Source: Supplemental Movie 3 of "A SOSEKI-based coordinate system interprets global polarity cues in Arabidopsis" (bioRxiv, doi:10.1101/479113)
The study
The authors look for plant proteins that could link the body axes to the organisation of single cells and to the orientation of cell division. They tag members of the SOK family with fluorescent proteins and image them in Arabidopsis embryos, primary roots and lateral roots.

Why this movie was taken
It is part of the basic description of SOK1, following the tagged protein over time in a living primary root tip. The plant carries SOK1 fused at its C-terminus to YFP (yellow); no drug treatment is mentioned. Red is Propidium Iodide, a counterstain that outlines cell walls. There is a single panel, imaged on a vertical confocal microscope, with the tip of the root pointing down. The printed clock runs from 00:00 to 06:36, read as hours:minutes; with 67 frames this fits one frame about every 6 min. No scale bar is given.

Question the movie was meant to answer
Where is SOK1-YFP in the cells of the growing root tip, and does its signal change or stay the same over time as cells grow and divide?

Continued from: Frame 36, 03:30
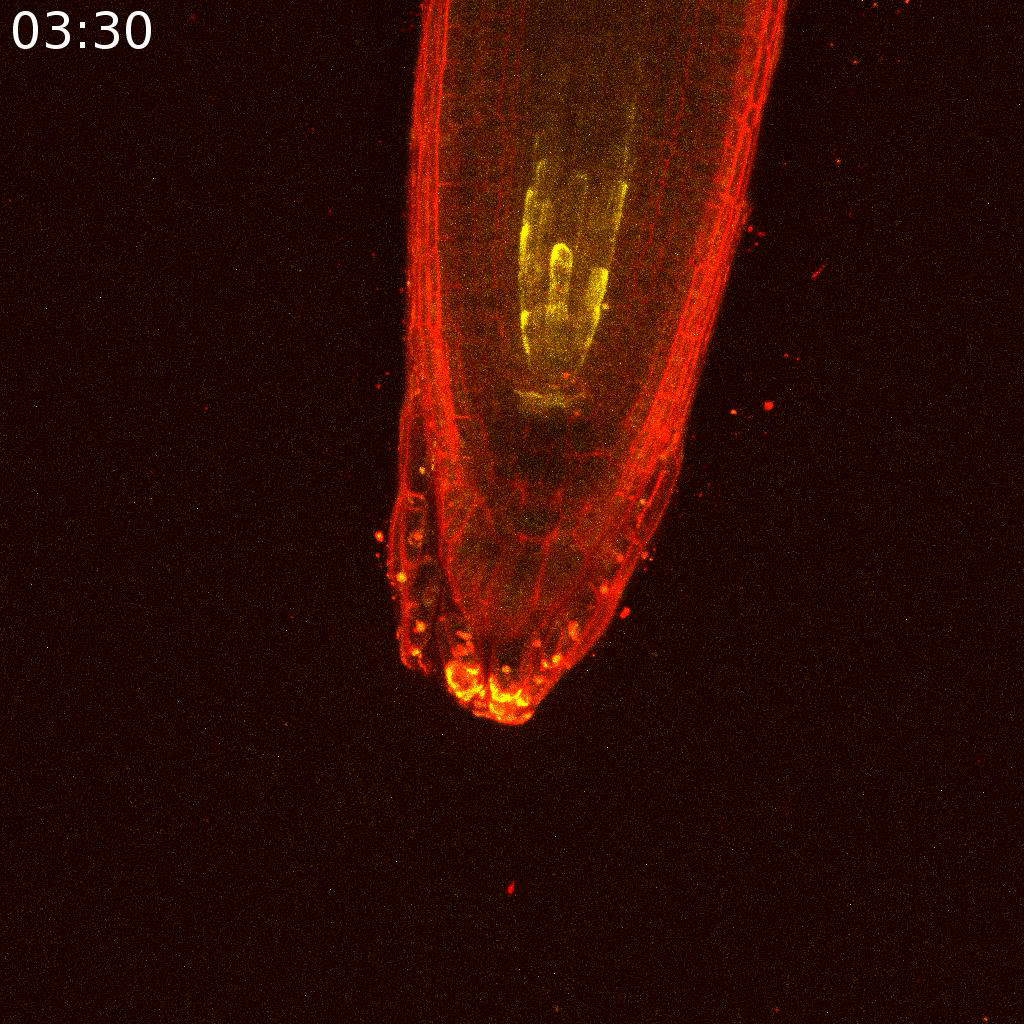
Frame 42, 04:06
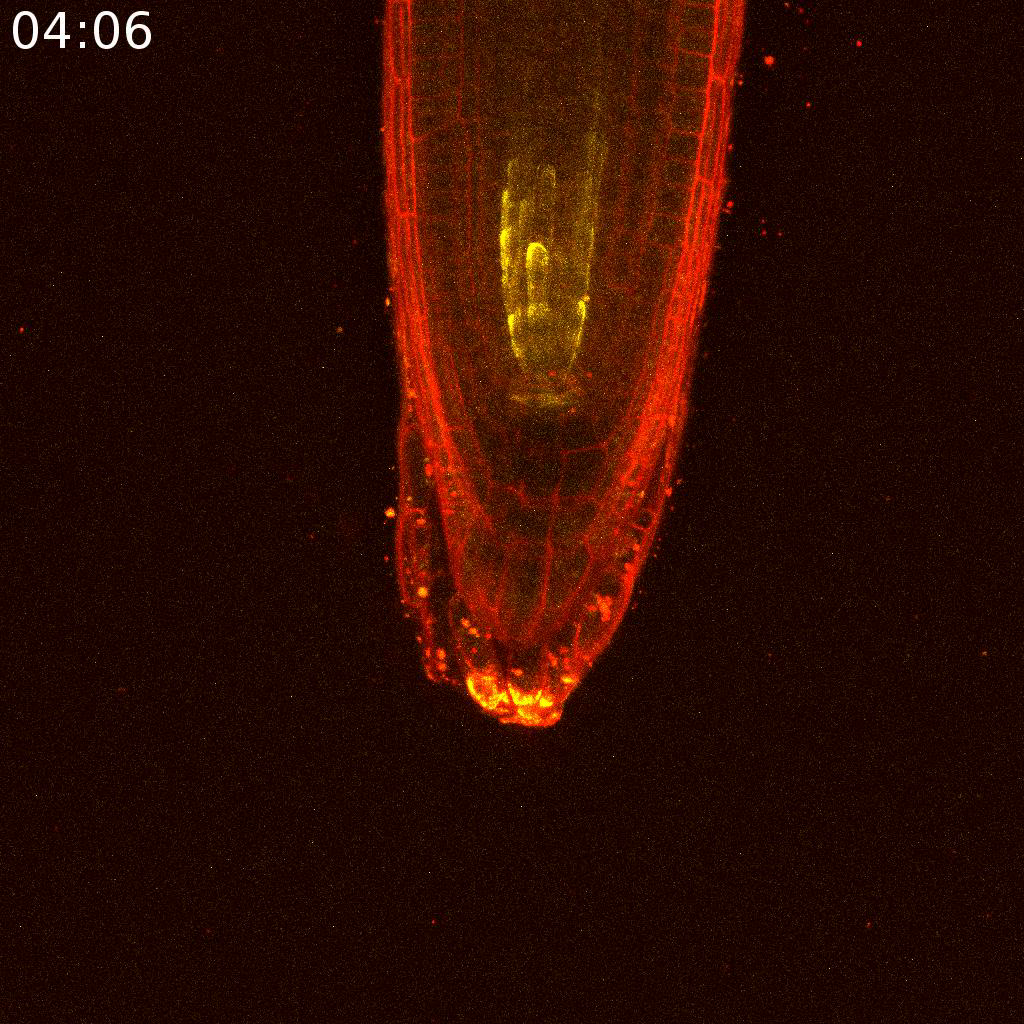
The stele cells keep SOK1-YFP at their outer, shootward corners, but the opposite flank shows a different set. Its wide patch narrows and dims until it is almost gone by about 03:54, and the corner higher up fades too, while the tipward cell's corner sharpens into a clear hook. Cross-walls in the outer tissues come into focus over the same period, so a changed optical section explains this better than SOK1 removal. It also supports reading the patch as a grazed cell face.

The new hook mirrors the lower corner on the first flank, at nearly the level of the arch in the core. Outer, shootward marking therefore extends close to the stele base on both sides. The core hook, arch and basal outline persist, with spacing changed by only a few percent.

The tip turns another 5–7 degrees, reaching nearly vertical. Specks retreat at an almost constant rate, so growth continues steadily through the turn. No division is resolved.

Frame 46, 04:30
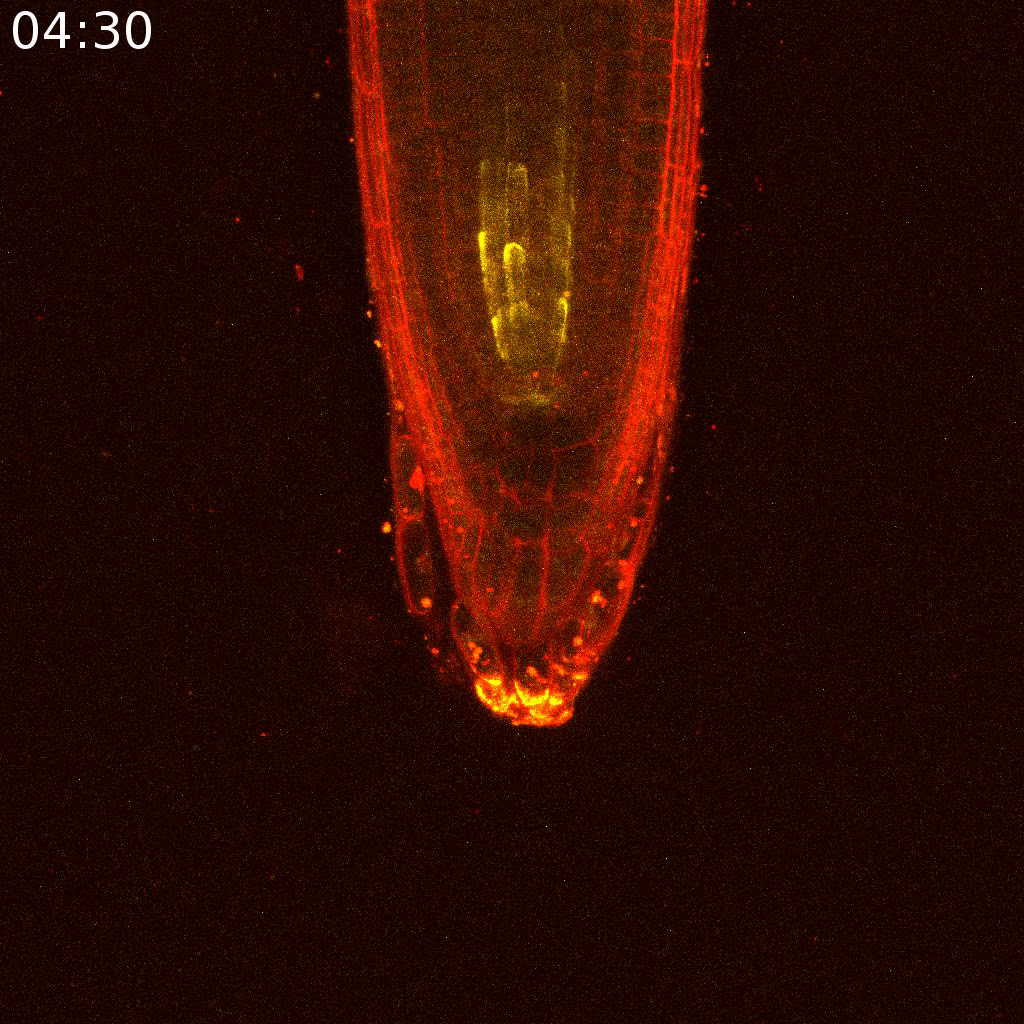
The stele cells keep SOK1-YFP at their outer, shootward corners, although one stretch disappears from the first flank. The outer line one cell shootward of the lasting bright segment fades by about 04:24, while the next segment keeps its sharp corner. Over the same minutes, a core cell farther up gains a clearer shootward cap with straight sides, an outer corner returns higher on the opposite flank, and the basal outline narrows. Such mixed gains and losses fit a shifted optical section better than local SOK1 removal. The core hook, arch and both lower corners keep their spacing, and no division is resolved.

The tip turns about 3 degrees more and is now vertical, while specks retreat at an unchanged rate, so elongation out of view continues.

The loosened root cap layer now ends farther from the tip. Its tipward cells have either detached or left the section. Propidium iodide brightens in a small wedge within this layer, possibly a dying cap cell.

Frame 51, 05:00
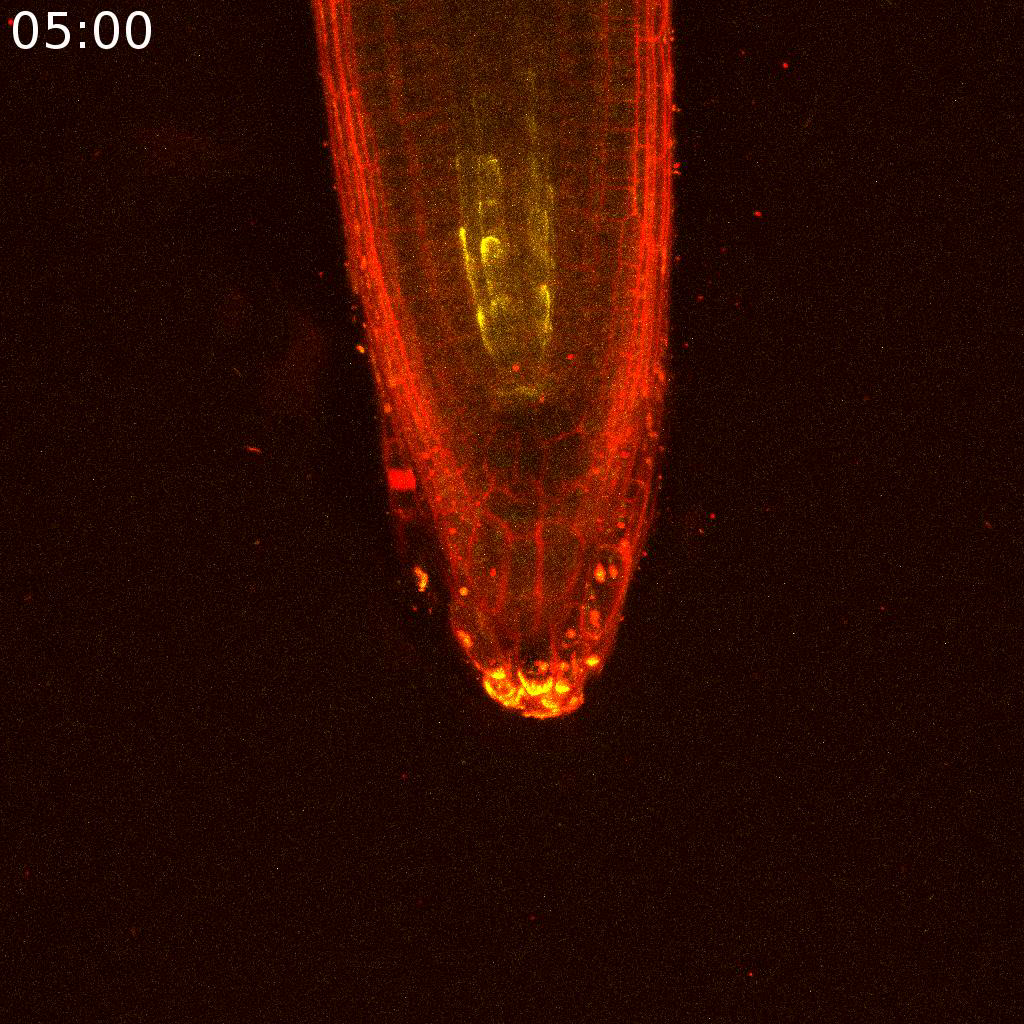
The stele cells keep SOK1-YFP at their outer, shootward corners, and one core cell gains a new internal mark. From about 04:36 a faint transverse SOK1 band appears roughly midway between the core hook and the cap above it, whose spacing is unchanged, and it strengthens until 05:00 while most other stele signal dims. This stretch of file has lengthened by about a quarter since the movie began, so a division, with SOK1 gathering at the lower daughter's shootward end, would fit well. Propidium iodide cannot confirm it, since it shows no stele cross-walls even at established cell ends. The adjacent outer line thins into a nearly continuous trace as the root tilts, so a neighbouring cell entering the optical section remains possible.

The brightening wedge in the loosened cap layer spreads into a cell-shaped block, supporting loss of membrane integrity. Tipward of it, cell outlines fade while bright debris remains, consistent with death and breakdown during shedding, though these cells may partly have left focus.

The tip tilts 3–4 degrees away from vertical, compatible with nutation. Specks retreat steadily by almost a cap-length, while hook-to-base spacing holds, so elongation still occurs out of view.

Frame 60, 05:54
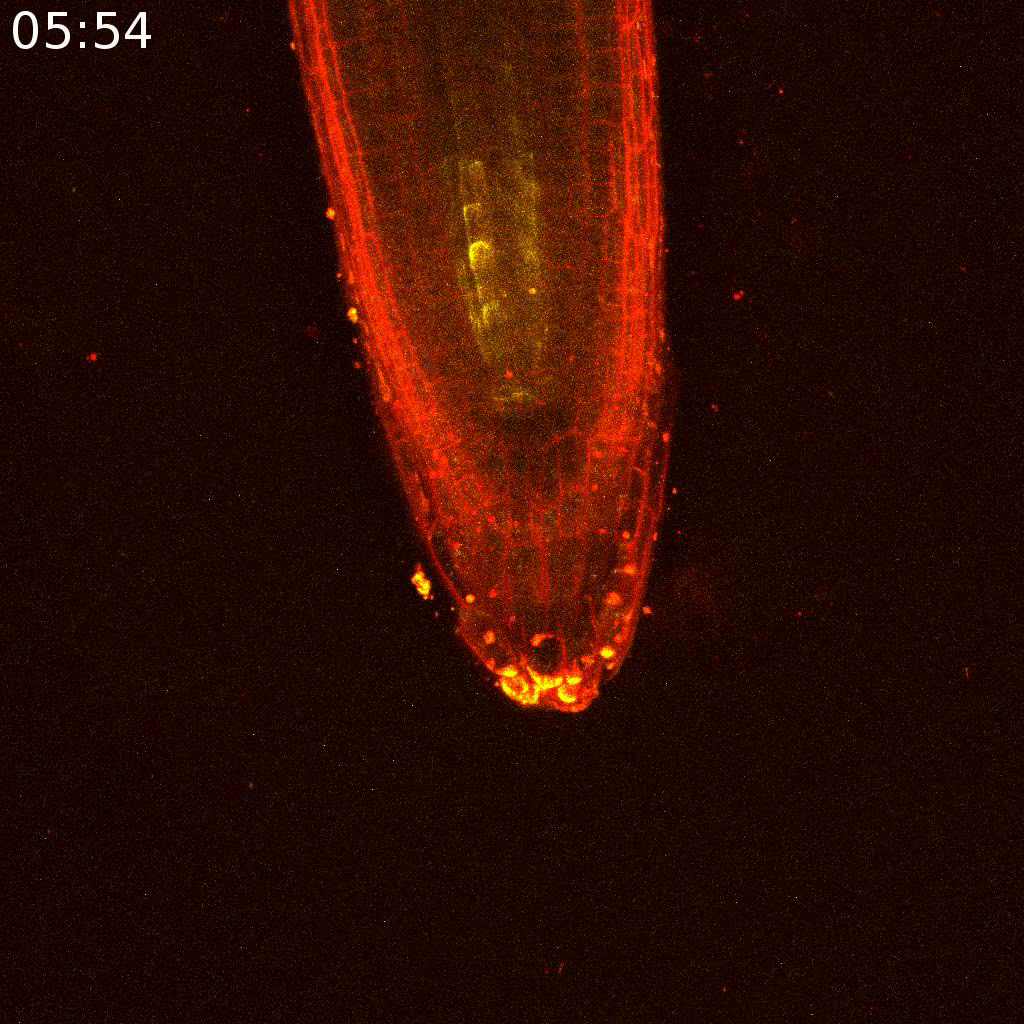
The core cell with the new internal SOK1-YFP band now carries a hooked corner at that level: SOK1 runs across the shootward end and bends down the outer side, repeating the shape of the hook below. The mark strengthens to about 05:06 and then holds, although the signal around it fades. This makes a true cell end more likely than a stray internal band. A recent division could have produced it, but a neighbouring cell entering the section would look the same, and propidium iodide does not resolve stele cross-walls well enough to choose.

The outer lines fade on the first flank, and the opposite hook blurs into diffuse signal mainly after about 05:24, while the core hook and basal mark persist. Loss on both sides together fits a section leaving the stele's median plane better than SOK1 removal. Hook-to-base spacing changes by only about 2%.

The dye-filled cap cell disappears between about 05:12 and 05:36, through detachment, lysis or loss of focus, leaving debris beside the root. A cap layer on the opposite flank also appears to loosen. The tip tilts about 3 degrees further.

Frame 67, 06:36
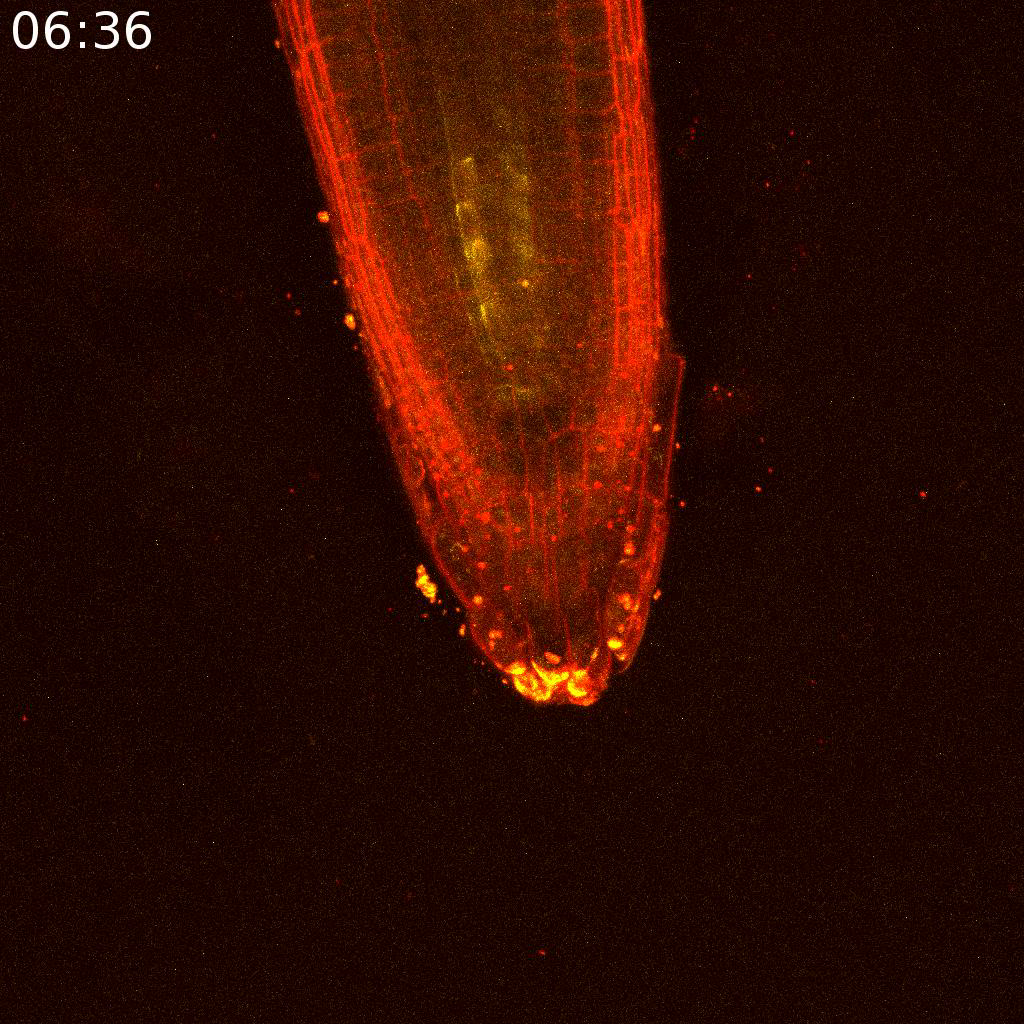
The stele cells end the movie with SOK1-YFP still on their outer and shootward sides, although the core hook blurs into a broad patch mainly in the last 6 to 12 minutes. The arch below it loses its transverse part and reads as a lateral line, while the hooked mark higher in this file stays sharp. As outer-tissue cross-walls also come into focus, the section has probably shifted. Hook-to-base spacing changes by only about 2%.

On the opposite flank, the root cap layer, already faintly raised at its shootward end, shows a clear, straight, free cell edge by 06:12. It remains joined tipward, and propidium iodide marks its walls without filling the cells in view, so these still look intact as they separate. In Arabidopsis, cap detachment begins with programmed death at the shootward end of the lateral root cap [PMC9245187], so cells beyond this edge may already have died and cleared. This supports the loosening I suspected.

The tip tilts 2–3 degrees further and advances more than a cap-length at a steady rate. SOK1 polarity thus persists over 6.6 hours of growth; with no division confirmed, its inheritance through division remains open.

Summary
The root meristem supplies cells while elongation farther shootward, out of view, pushes it forward. Surrounding specks retreat shootward from the first frames at a nearly steady rate, slowing by about 10–15%. The meristem itself grows slowly but measurably: from 00:00 to 06:36 the core hook moves about 9% farther from the basal cells and the cap above it about 17%, and the stretch between them lengthens by about a third. Within the stele, SOK1-YFP occupies a restricted part of each cell's edge, usually the outer side and its shootward corner. Hooks are visible on one flank at 00:00 and on both by 00:12. They travel with their cells as the tip swings about 15 degrees one way by 01:36, returns to vertical by 04:30 and leans about 10 degrees the other way by 06:36. The core hook stays distinct until it blurs in the last 6–12 minutes. At the stele base, SOK1 outlines flattened cells, probably quiescent centre or adjoining initials, and weakens abruptly at about 03:30. Meanwhile outer root cap layers loosen on one flank, where a cell fills with propidium iodide, then on the other. Most abrupt SOK1 changes coincide with altered focus in other tissues.

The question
Partly answered. SOK1-YFP lies in the stele near the tip, mainly at outer, shootward cell corners, and in a basal group (00:54, 03:00, 04:30), matching its reported apical outer edge in young vascular cells [PMC7318577]. Its position is stable: the core hook stays on the same face for hours while its cell is carried along, and no SOK1 is seen moving to another face. Stability of amount is not shown. Stele signal falls steadily after about 03:30 to a small fraction by 06:36, but unevenly: base and one flank first, the other flank after 04:18, the core hook last. That order fits a drifting optical section better than bleaching alone, though bleaching or real loss may add. Behaviour through division is unresolved. New transverse marks at about 01:42 and 04:36 could be daughter cell ends; the second forms midway along a lengthened stretch and gains a hooked corner. Stele cells divide about every 16 hours in other roots [PMC6446972], so some divisions are expected here, but propidium iodide resolves no stele cross-walls and cannot confirm or exclude them.

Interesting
1. Basal cells carry SOK1 as a flattened outline, whereas stele cells show corners. Polarity may be absent or organised differently near the quiescent centre. Confidence is low, since two thin cells seen edge to edge could look alike. Z-stacks with a quiescent centre marker such as WOX5 and a membrane marker would test this.

2. The tip swings to one side, returns and passes vertical while SOK1 keeps its place. Polarity may therefore follow tissue axes rather than gravity. I am confident of the swing, but less of its cause: nutation, gravitropism or contact with the medium. Rotating the root by 90 degrees while tracking SOK1 in three dimensions would help.

3. Root cap layers loosen differently: the first gapes tipward and has a dye-filled cell by 05:00, while the second lifts shootward with walls stained but cells unfilled (06:36). The second matches known detachment, which begins with programmed death at the shootward end of the lateral root cap and releases living columella cells [PMC9245187]. Confidence is low that these are two distinct modes, since each layer was seen at a different stage. A cell death reporter, viability dye and mutants such as *smb* could separate these steps.

